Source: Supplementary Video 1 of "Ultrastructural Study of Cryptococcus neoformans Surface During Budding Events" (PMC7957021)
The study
The authors use light and electron microscopy to describe the surface of the yeast Cryptococcus neoformans (plasma membrane, cell wall and polysaccharide capsule) while cells bud.

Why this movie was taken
It is the live-cell part of the study, made to follow proliferation before the fixed-cell imaging. Wild-type C. neoformans var. grubii H99 yeasts were taken from Sabouraud agar, put into liquid Sabouraud medium (nutrient-rich) at 10^4 cells/mL in a glass-bottom dish and allowed to attach. No drug treatment and no fluorescent marker are described for this experiment; the picture is grey-scale phase contrast, 40x objective, inverted microscope. Single panel, one fixed field of view, one image per minute for 5 h (301 frames); the printed clock runs from 00:00 h to 05:00 h. A white scale bar is at bottom right; its length is not given for the video, but the related Figure 1 states 5 µm, so it is probably the same.

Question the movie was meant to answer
When, how often and at which places on the cell surface do yeast cells form buds over 5 h?

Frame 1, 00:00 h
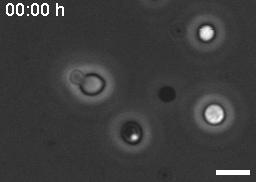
Cryptococcus neoformans is an encapsulated yeast that multiplies by budding. A mother cell chooses a site, locally loosens and rebuilds its chitin- and glucan-containing wall, and directs secretory vesicles there along polarised actin, so that new membrane and wall swell into a daughter. From other work, the nucleus typically moves into the bud before mitosis, then a septum forms and is digested to free the daughter. The polysaccharide capsule, anchored to the outer wall, must also accommodate the emerging bud. These wild-type cells have just been placed in rich medium, and the movie will show when each starts budding, how often, and whether it reuses a site.

The population starts out unsynchronised. One mother already carries a bud a little over half her diameter, with the two outlines still meeting at the neck, so she passed bud emergence before filming began. The other clearly visible round cells show no bud; they may be in G1 or resting after growth on agar, though a bud above or below them would be hidden. One of them holds a compact bright inclusion, possibly a lipid droplet or vacuolar granule. The uniformly dark, nearly halo-free disc may be a cell of different density, and its viability is unknown. The halos are largely phase-contrast optics, so they do not measure capsule thickness.

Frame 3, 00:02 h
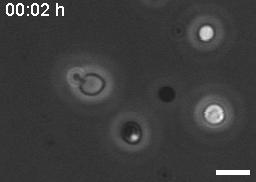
The yeasts show no measurable growth or division over these two minutes, and none of the unbudded cells has begun a bud. That is expected: in other work, synchronised Cryptococcus in rich medium at 30 °C put out buds about every 75 minutes (PMC5137879), so wall and membrane delivery would enlarge a bud only slightly in this time.

The existing bud stays at the same site on its mother, and a dark bridge now marks the neck, consistent with a daughter still attached; whether cytoplasm is continuous or a septum has formed cannot be told. Her bud seems to shrink to a small dark core within one minute, but the unbudded cells' rims change in the same step, so this is most likely a focus shift rather than collapse. A pale ring about as wide as the earlier outline still surrounds the core, so the bud is probably still a little over half the mother's diameter.

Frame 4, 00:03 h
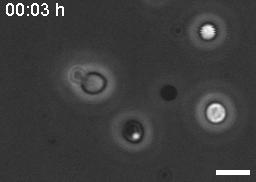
The yeasts are still not visibly growing or dividing: no new bud has emerged, and the budding mother keeps her single daughter at the same place on her wall. Within this minute the daughter's small dark core has given way to a broader, paler, rounded profile with fine rings around it. Delivering new wall and membrane could not rebuild a bud that fast, so this reversal supports the earlier reading that its apparent shrinkage was a focus effect. The bud probably lies at a slightly different height from the mother, and its true size remains uncertain.

All the clear cells, including the dark disc, shift by a similar small amount in the same direction, which indicates stage or sample drift. Cryptococcus yeasts have no flagella and do not crawl. Their nearly unchanged spacing fits cells held on the glass, but one minute cannot prove firm attachment, and the disc's shared movement says nothing about its viability.

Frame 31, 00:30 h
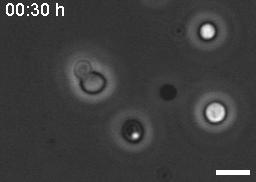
The mother keeps her daughter for the whole half hour and goes on enlarging her. The daughter's rim widens from about three-fifths to nearly four-fifths of the mother's width while the mother's own width barely changes, as expected if secretion of membrane and wall is directed into the bud. Part of the early gain may be focus at her height, but she is smoother and consistently larger from about 21 minutes on.

The pair also changes orientation rather than separating. The daughter holds her bearing until about 23 minutes, then swings roughly 25 degrees around the mother's edge within a few minutes, while the mother's centre stays put. Their contact moves along the mother's outline at nearly constant spacing, so the pair most likely pivoted as one body, with the neck, or a septated junction embedded in capsule, still holding them. The round mother shows no landmark to prove she turned, and a daughter already cut free but held by capsule could also slide this way. It is not evidence of a new bud site.

No other cell has budded. They are probably still in lag after transfer from agar; unbudded Cryptococcus from stationary phase can be held in G2 as well as G1 (PMC8510536). The dark disc remains inert.

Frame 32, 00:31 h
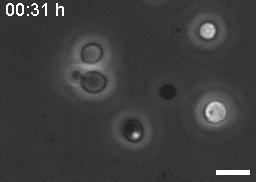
The mother still carries her bud, but a second, unbudded yeast now lies beside her, separated by a narrow bright gap. Nothing can grow to nearly nine-tenths of the mother's width in a minute, so this cell moved into view. Since the bud is still on the mother, the newcomer is probably a neighbour that settled from above or was carried in by the medium, and not the daughter cut free.

The bud has swung back to about the bearing it held in the first 20 minutes, so the earlier pivot was not permanent. Its compact dark core and dark neck match its appearance at 2 minutes, and a pale ring of about the earlier outline's width surrounds the core. This is a refocused view of the same bud, not a smaller one; the rims of all the cells change in the same step.

The gap probably reflects capsules keeping the walls apart. The other cells remain unbudded.

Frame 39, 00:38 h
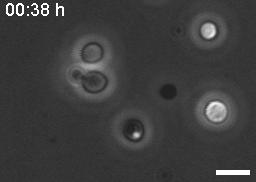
The yeasts show no measurable growth, bud emergence or separation over these seven minutes. The mother keeps her bud at the same position, and the dark neck between them persists in every frame. The earlier pivot has therefore stopped for now, and the bud's dark-cored appearance, with a wider pale ring around it, is steady rather than a one-frame flicker. Secretion of membrane and wall into the bud may continue, but seven minutes of it would probably be too little to resolve here.

The second yeast stays beside her at constant spacing, so it has come to rest there, probably with capsule between the two walls. It shows no bud.

In the larger bright cell, a small dark granule starts near one edge, shifts along the interior over several minutes and becomes fainter by the end. It is probably moving inside the cytoplasm or a vacuole, with some change of focus; it is not a bud. The other cells remain without visible buds, which still fits lag after transfer from agar.

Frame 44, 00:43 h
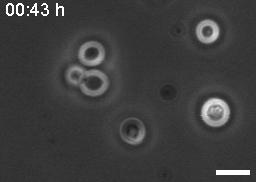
The yeasts neither bud nor separate in these five minutes. The mother keeps her daughter at the same place on her wall, and the second yeast rests beside them without a visible bud. Every cell changes appearance together, in two abrupt steps around minutes 39 and 43 with little change between them. This is refocusing, so the bright rims do not mean that walls or capsules have thickened.

The new focal plane shows the daughter as a rounded body roughly three-quarters of the mother's width, fringes included. Her dark core is therefore only part of her profile, and she is already a well-grown bud. The dark neck shrinks to a spot at the junction in the last step, which cannot be read as septum closure.

The bright inclusion in the lower cell fades, and the dark disc pales around a faint central dot. Both contrasts depend on focus, so neither shows lipid use or a change in viability.

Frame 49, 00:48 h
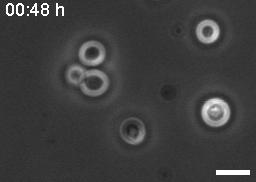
The yeasts neither bud nor separate over these five minutes, and the daughter keeps her place on the mother with the second yeast still resting beside them. At this steady focus her rounded outline, about three-quarters of the mother's width, holds in every frame. Any growth is too small to resolve.

The one change is inside the large bright cell. Its granules differ from minute to minute: several small spots merge into one bright spot, which fades by minute 47 and returns a minute later. The neighbouring cells look constant, so a shared focus change is unlikely. Granules, perhaps in a vacuole, are probably jostling by thermal motion through a fluid interior, which fits the shifting granule seen earlier. Slight rocking of the whole cell could produce the same flicker. Neither shows preparation for budding, and both can occur without metabolic activity.

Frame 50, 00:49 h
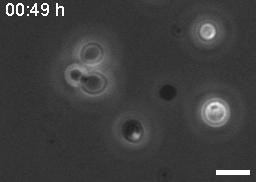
The yeasts neither bud nor separate in this minute. The daughter stays at the same place on her mother, and the second yeast still rests beside them. Every cell changes appearance at once with its centre unmoved, so this is refocusing and not a change in wall, capsule or cytoplasm.

The new plane does test earlier readings. The dark neck between daughter and mother is visible again, so its shrinking at 43 minutes was optical. The two cells probably remain joined, although this contrast cannot show whether cytoplasm is continuous or a septum lies across the neck. The daughter again has a compact dark core inside a broad pale surround, while her outer outline keeps nearly the same width, confirming that the core alone understates her size.

The lower cell's bright inclusion has also returned near its edge, so it was not consumed; a lipid droplet or dense granule still fits. The dark disc darkens again, which says nothing about its viability.

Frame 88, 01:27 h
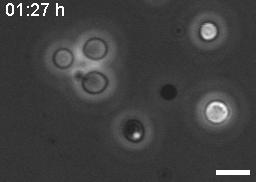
The mother has released her daughter and now carries a small dark projection that is probably her next bud. The daughter swings further around her from about 53 minutes, still joined by the dark bridge at 65. Within the next minute the bridge is gone and the outlines are separate, and she then moves away to leave a clear gap, at nearly nine-tenths of the mother's width. From other work, this requires a septum and enzymatic digestion of the shared wall; residual capsule may have held the pair afterwards, so cytokinesis could be older than the visible parting.

The projection is a faint corner by 68 minutes and a distinct knob by about 77, and it keeps enlarging to 87. It lies near the 49-minute junction, which suggests reuse of that region, though the mother may have turned and refocusing exaggerates its growth. Wall debris from the neck is possible. Since it stays with her, the dark "neck" I took as evidence of attachment may already have included this young bud.

The other cells still show no clear buds.

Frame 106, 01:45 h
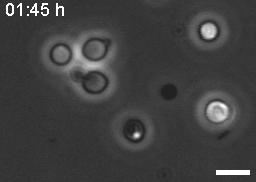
A second cell in the cluster has now started budding, while the mother's young bud keeps growing. The larger neighbour, which came to rest beside her, is smooth and round until about 96 minutes, has a slight corner at 98 and carries a small dark knob by 105. The knob enlarges steadily at one place, facing away from the other two cells. That fits polarised secretion and local wall remodelling at a site committed shortly before. In other work, Cryptococcus buds can emerge anywhere from G1 to G2 (PMC5137879), so emergence alone does not fix its cell-cycle stage.

The mother's projection widens from a compact knob to a blurred, rounded profile still joined to her, at roughly half her width. Its sustained growth makes wall debris, which I had left open, unlikely. The released cell shifts slightly away from this bud, possibly pushed through intervening capsule, and remains unbudded.

The large bright cell may be starting too: from about 91 to 95 minutes a pale arc lifts off one flank, and it stands farther out by 105, as an early bud at another height would. The other isolated cells show no buds. The rod near the large bright cell appears suddenly at 105 minutes, so it drifted in rather than budded.

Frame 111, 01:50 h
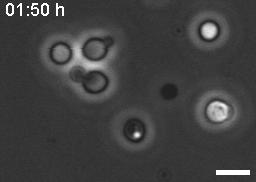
The second budding cell is still building her daughter. At 105 minutes the bud was a dark corner on her wall, and by 110 it is a rounded knob with its own outline, roughly a third of her width. It stays at one site and enlarges through the intermediate minutes, as expected if secretory vesicles keep delivering membrane and wall there.

The first mother's bud remains attached where it was. It shows a compact dark core from 106 to 109 minutes, then a rounded profile about two-thirds of her width. All the cells' rims change in the same steps, so this is refocusing and gives no growth rate. The released cell beside them is still unbudded; newborn yeasts commonly need to grow before budding.

The large bright cell keeps the pale bulge on the same flank in every frame, and it stands out farther than at 105 minutes whatever the focus. It is probably an early bud, though an adjoining out-of-focus body remains possible. The rod leaves within two or three minutes, confirming that it was not part of that cell.

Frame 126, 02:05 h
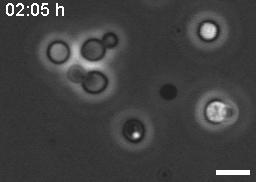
Three mothers are now building daughters. The second budding cell shows it most clearly: her bud grows from a knob a third of her width to a smooth sphere nearly three-fifths of it, on the same site and across a narrow neck. Her own diameter hardly changes, so new membrane and wall are going mainly into the daughter, as polarised secretion predicts. The cells' rims stay similar, so focus explains little of this growth.

The large bright cell's flank bulge also extends steadily outward, and by the end it is a rounded lobe with a dark patch near the junction and a halo bending around it. This makes a true bud much more likely than an adjoining body. The patch could be the neck or bud contents.

The first mother's daughter stays attached and gains little measurable width, perhaps nearing full size, though she lies out of focus. The released cell edges slightly away, probably pushed through shared capsule, and is still unbudded, as are the remaining isolated cells.

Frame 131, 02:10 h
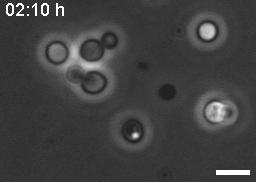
The three mothers keep their daughters, and only the second budding cell shows a hint of growth. Focus shifts for four minutes and then returns to nearly the same plane, so the two end states can be compared. Her daughter is slightly wider, by perhaps a tenth, and still rounded across a narrow neck, while the mother's width is unchanged. This is near the limit of measurement, but it fits continued delivery of membrane and wall to the bud.

The shared refocusing also shows that the daughters sit differently. The first mother's daughter becomes a dark core in a pale ring, while the second's becomes an evenly dark disc, so the first probably lies at a different height from her mother. Her apparent size therefore remains the less reliable of the two. Dark bridges persist at both necks but do not reveal whether septa have formed.

The large bright cell keeps its lobe, with little resolvable growth. The released cell and the other isolated yeasts remain unbudded; the small dark body appearing free in the medium is attached to none of them.

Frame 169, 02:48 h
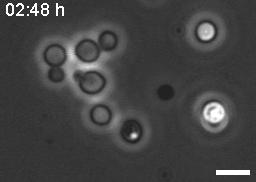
The first mother has shed her second daughter and started a third bud at about the same place on her wall. The daughter lifts and shifts from about 134 minutes, lies over her at 146 to 149, and at 150 rests against her wall some 55 degrees from the old junction. The mother shows a new dark corner at that old junction by 151 minutes, so the daughter is no longer held there: septum digestion must already have freed her, and the dark bridge at 130 minutes was weak evidence of attachment. Until 163 minutes she clings to the mother's edge, probably by shared capsule; then within two minutes she jumps clear and settles, sharply focused, beside the inclusion-bearing cell. The new corner becomes a knob by 168, supporting reuse of the old bud region. Her visible releases are roughly 85 minutes apart.

Her first daughter now buds too: a faint projection at about 139 minutes reaches about two-thirds of that cell's width. That cell had widened by about 15% before budding, fitting growth to a threshold size. The second budding cell's daughter reaches about four-fifths of her width, still touching her.

The large bright cell's lobe, now a round body of its own, holds one flank until about 158 minutes, passes partly out of sight against her, and from 163 shows on an adjacent flank. The pair rolled, or the bud has been cut and slides around her. The other isolated cells remain unbudded.

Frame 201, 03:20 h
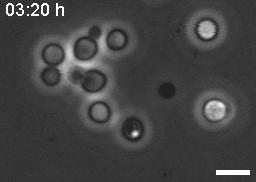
Two mothers shed daughters here and both begin another bud. The second budding cell's daughter, still touching at 171 minutes, is separated by a clear gap at 172. A small corner appears on the mother at about 177, close to the former junction, becomes a dark knob by about 187 and is nearly half her width at 200; polarity cues or remodelled wall probably persist there. Its bearing then swings about 20 degrees, more likely by the pair turning than by a change of site. Her buds first appeared some 80 minutes apart, similar to the first mother's rhythm.

The large bright cell completes a cycle as well. At 171 minutes her lobe moves into view as a rounded daughter beside her; a minute later a round, nearly full-sized yeast lies free beyond a gap, and it leaves the field by 174. It is almost certainly her daughter, carried off by the medium. The mother is then smooth until about 184 minutes, when a new bulge rises on the flank where her first bud appeared and extends steadily to 200. Her successive buds are some 95 minutes apart. Because the new bud has the old bearing, she probably had not rolled: the cut daughter slid around her before leaving.

The first mother's third bud swells to a blurred disc roughly two-thirds of her width, though focus limits that measure. Her first daughter's bud reaches over four-fifths of that cell's width. Her second daughter is still unbudded, consistent with newborn growth delay.

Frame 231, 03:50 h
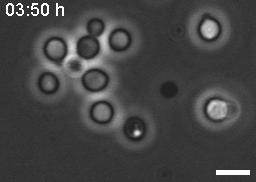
Two more cycles finish, and a previously unbudded cell starts its first. The first daughter's own daughter is clear of her by 204 minutes and drifts farther off. By about 221 a small corner appears near that old junction and grows to 230; it is probably her second bud, about 80 minutes after her first appeared.

The original mother's third daughter still lies against her at 223 minutes, but by 224 she has lifted off and changes to a dark core in a bright ring, then hovers among the neighbours, above or below their plane. Releases near 66, 150 and 224 minutes give this mother a fairly regular rhythm of about 75 to 85 minutes.

The second budding cell's new bud widens from half to about three-quarters of her unchanged width, fitting continued polarised secretion. The large bright cell's second bud extends steadily at one bearing throughout the half hour, on the flank that bore her first, so it is real growth rather than a pair rolling into profile.

The isolated upper bright cell becomes slightly pointed at about 221 minutes and has a small projection by 230, an emerging bud after a long lag. She had widened by about a sixth since 30 minutes, so her lag was at least partly growth. The two recently released daughters that remain in view are still unbudded.

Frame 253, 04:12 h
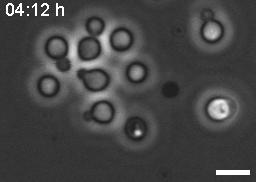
Three more buds become established, so most of the cluster is now cycling. The first daughter's corner, seen at 230 minutes, enlarges steadily at one site to about 60% of her width, confirming her second bud. The lower two cluster cells, the original mother and her second daughter, grow corners from about 236 to 242 minutes that become dark knobs by 252. The mother's buds keep appearing about 80 to 85 minutes apart on nearly the same flank, and the second daughter budded about 90 minutes after she was cut free, after widening by a tenth or more; her elder sister took about 73.

The upper isolated cell's projection swells to about half her width, establishing it as a bud. The second budding cell keeps hers, now about four-fifths of her width.

The third daughter leaves her gap at 232 minutes, passes between and over the central cells, and by 233 has settled, sharply focused and unbudded, on the mother's far side. A single minute is too fast for anything but passive carriage.

The large bright cell's bud grows outward until about 248 minutes, then narrows in profile within two or three minutes while its outer limit stays nearly unchanged and her granules rearrange. This is probably the bud tilting or sinking out of profile, not retraction, so the hour of growth before it stands.

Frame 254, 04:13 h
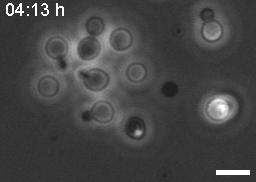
The yeasts neither start nor finish a bud in this minute. All five clear mother-bud pairs keep their arrangement, and the other cluster cells remain unbudded. Every rim thins and pales at once while the cell centres stay put, so this is refocusing and not wall thinning or capsule loss.

The buds respond differently, which suggests that mothers build them at different heights. The first daughter's bud collapses from a round disc to a narrow dark core, and the central mother's knob becomes a thin wedge. The lowest cluster cell's bud and the upper isolated cell's bud instead become darker and more distinct. Budding is therefore probably not confined to the plane of the glass, and some early buds could have been missed.

The large bright cell still carries her well-grown bud. It looks broader again in this plane, so part of its narrowing after 248 minutes was optical, but its bearing has also turned some 20 degrees, so it has begun to shift against her.

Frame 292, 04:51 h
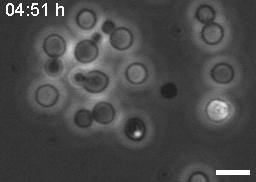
Two mothers complete further cycles. The second budding cell's daughter is clear of her by 259 minutes and moves outward; a corner near the old junction at about 265 is a knob by 270. Her buds have now appeared roughly 80 to 90 minutes apart, again reusing one wall region. Her previous daughter starts her own first bud by about 269, some 95 minutes after release and after widening by more than a tenth, and builds it to over half her width.

The large bright cell releases her second daughter. The bud slides out of sight against her at about 259 minutes, shows briefly on other flanks at 264 and 272, and at 276 lies clear of her as a dark-cored ring. A minute later it has settled beside her as a sharply outlined, nearly full-sized yeast. The bud was visible on her two minutes before, so this is her daughter and not a passing cell, and her two releases are about 105 minutes apart. A slight bulge then appears on the flank that bore both earlier buds, probably a third. It also suggests that the mother stayed put while the cut daughter slid around her.

The lowest cluster cell and the upper isolated cell both enlarge buds to about four-fifths of their widths without releasing them. The other two cluster buds enlarge too, but lie out of focus. Another yeast drifts in at the field's edge from about 285 minutes.

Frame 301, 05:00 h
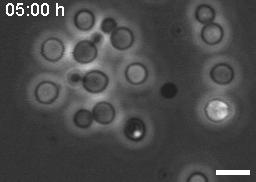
One more mother completes a cycle as the movie ends. The first daughter still holds her second bud at 292 minutes. At 293 the bud alone becomes a dark core in a bright ring, clear of her, so it has lifted off rather than been refocused. By 295 it crosses between the central cells, and at 297 it is at the field's edge, carried by fluid flow; it is then gone. That bud appeared roughly 70 minutes earlier. Her mother shifts toward the vacated space, as if the bud had held her off.

The central mother's bud moves from overlapping her to a clearer profile with a thin dark junction, suggesting tilting or early separation. The upper cluster bud gains slight width.

The large bright cell keeps the slight bulge on the flank of her earlier buds in every frame, which supports a third bud beginning there, though it is still small. The daughter freed beside her is unbudded. The inclusion-bearing cell and dark disc never visibly budded, while active cluster mothers reused one region every 80 to 90 minutes and the large bright cell every 95 to 105.

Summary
Cryptococcus multiplies by directing membrane and wall synthesis to one site, swelling a daughter there, then cutting her free through septation and digestion of the shared wall (the molecular steps are known from other work). The population began unsynchronised: one mother already carried a bud at 00:00, which grew from about three-fifths to nearly four-fifths of her width in half an hour. She released daughters near 66, 150 and 224 minutes and carries another bud at 05:00. A neighbour settled beside her at 31 minutes, began budding near 98 and released daughters at about 172 and 259. The large bright cell also cycled: her first bud was recognisable by about 95 minutes, released near 172 and carried out of view; her second began near 185 and was freed at 276; a third probably started at the end. The daughters joined in, the first budding from about 139 minutes and two others later, so two founders and their attached bud became eight separate cluster cells, four of them budded, plus one freed yeast carried away. The cluster mothers' widths changed little while their buds enlarged. The upper isolated cell budded only near 221 minutes. The inclusion-bearing cell and dark disc never visibly budded.

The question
The movie answers much of it. Timing and frequency: cluster mothers started buds about every 80–90 minutes and the large bright cell every 95–105, close to the roughly 75-minute period reported in rich medium at 30 °C (PMC5137879); other isolated cells budded late or not at all. Site: the original mother's four buds all arose within about 15 degrees of one bearing, the neighbour's three within about 20, and the large bright cell's two clear buds and probable third on one flank. The next bud often appeared within minutes of a release. This strongly favours repeated use of one region. Exact reuse of a bud scar is not shown, because round cells can turn unnoticed, no scar is labelled, focus varies, and buds above or below the focal plane may be missed. Cytokinesis may precede visible separation.

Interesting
Mothers rebud within about 1–17 minutes of visible release, but three daughters took about 73–97. Those daughters were nearly nine-tenths of a mother's width when freed, widened by more than a tenth, and budded at about full mother size. The upper isolated cell behaved alike: she began small, widened by about a sixth over three hours, and budded on reaching that width. A size threshold would explain both delays. Confidence is moderate, with few cells; one daughter was still unbudded at 05:00 despite reaching that width. Tracking volume with nuclear and septin markers would test size against age.

Several daughters slid around the mother, or over her, before leaving, while her next bud rose at the old site. The mother had probably stayed put, with the daughter already cut but tethered, perhaps by capsule. I am fairly sure of the movement, less of the tether. Filming an acapsular strain with a septum dye would test it.

The inclusion-bearing cell never visibly buds, and her bright inclusion holds nearly the same place for five hours, unlike the shifting granules in the large bright cell. She could be dormant or dead. I am confident of the arrest only. A viability dye and longer culture would distinguish these.

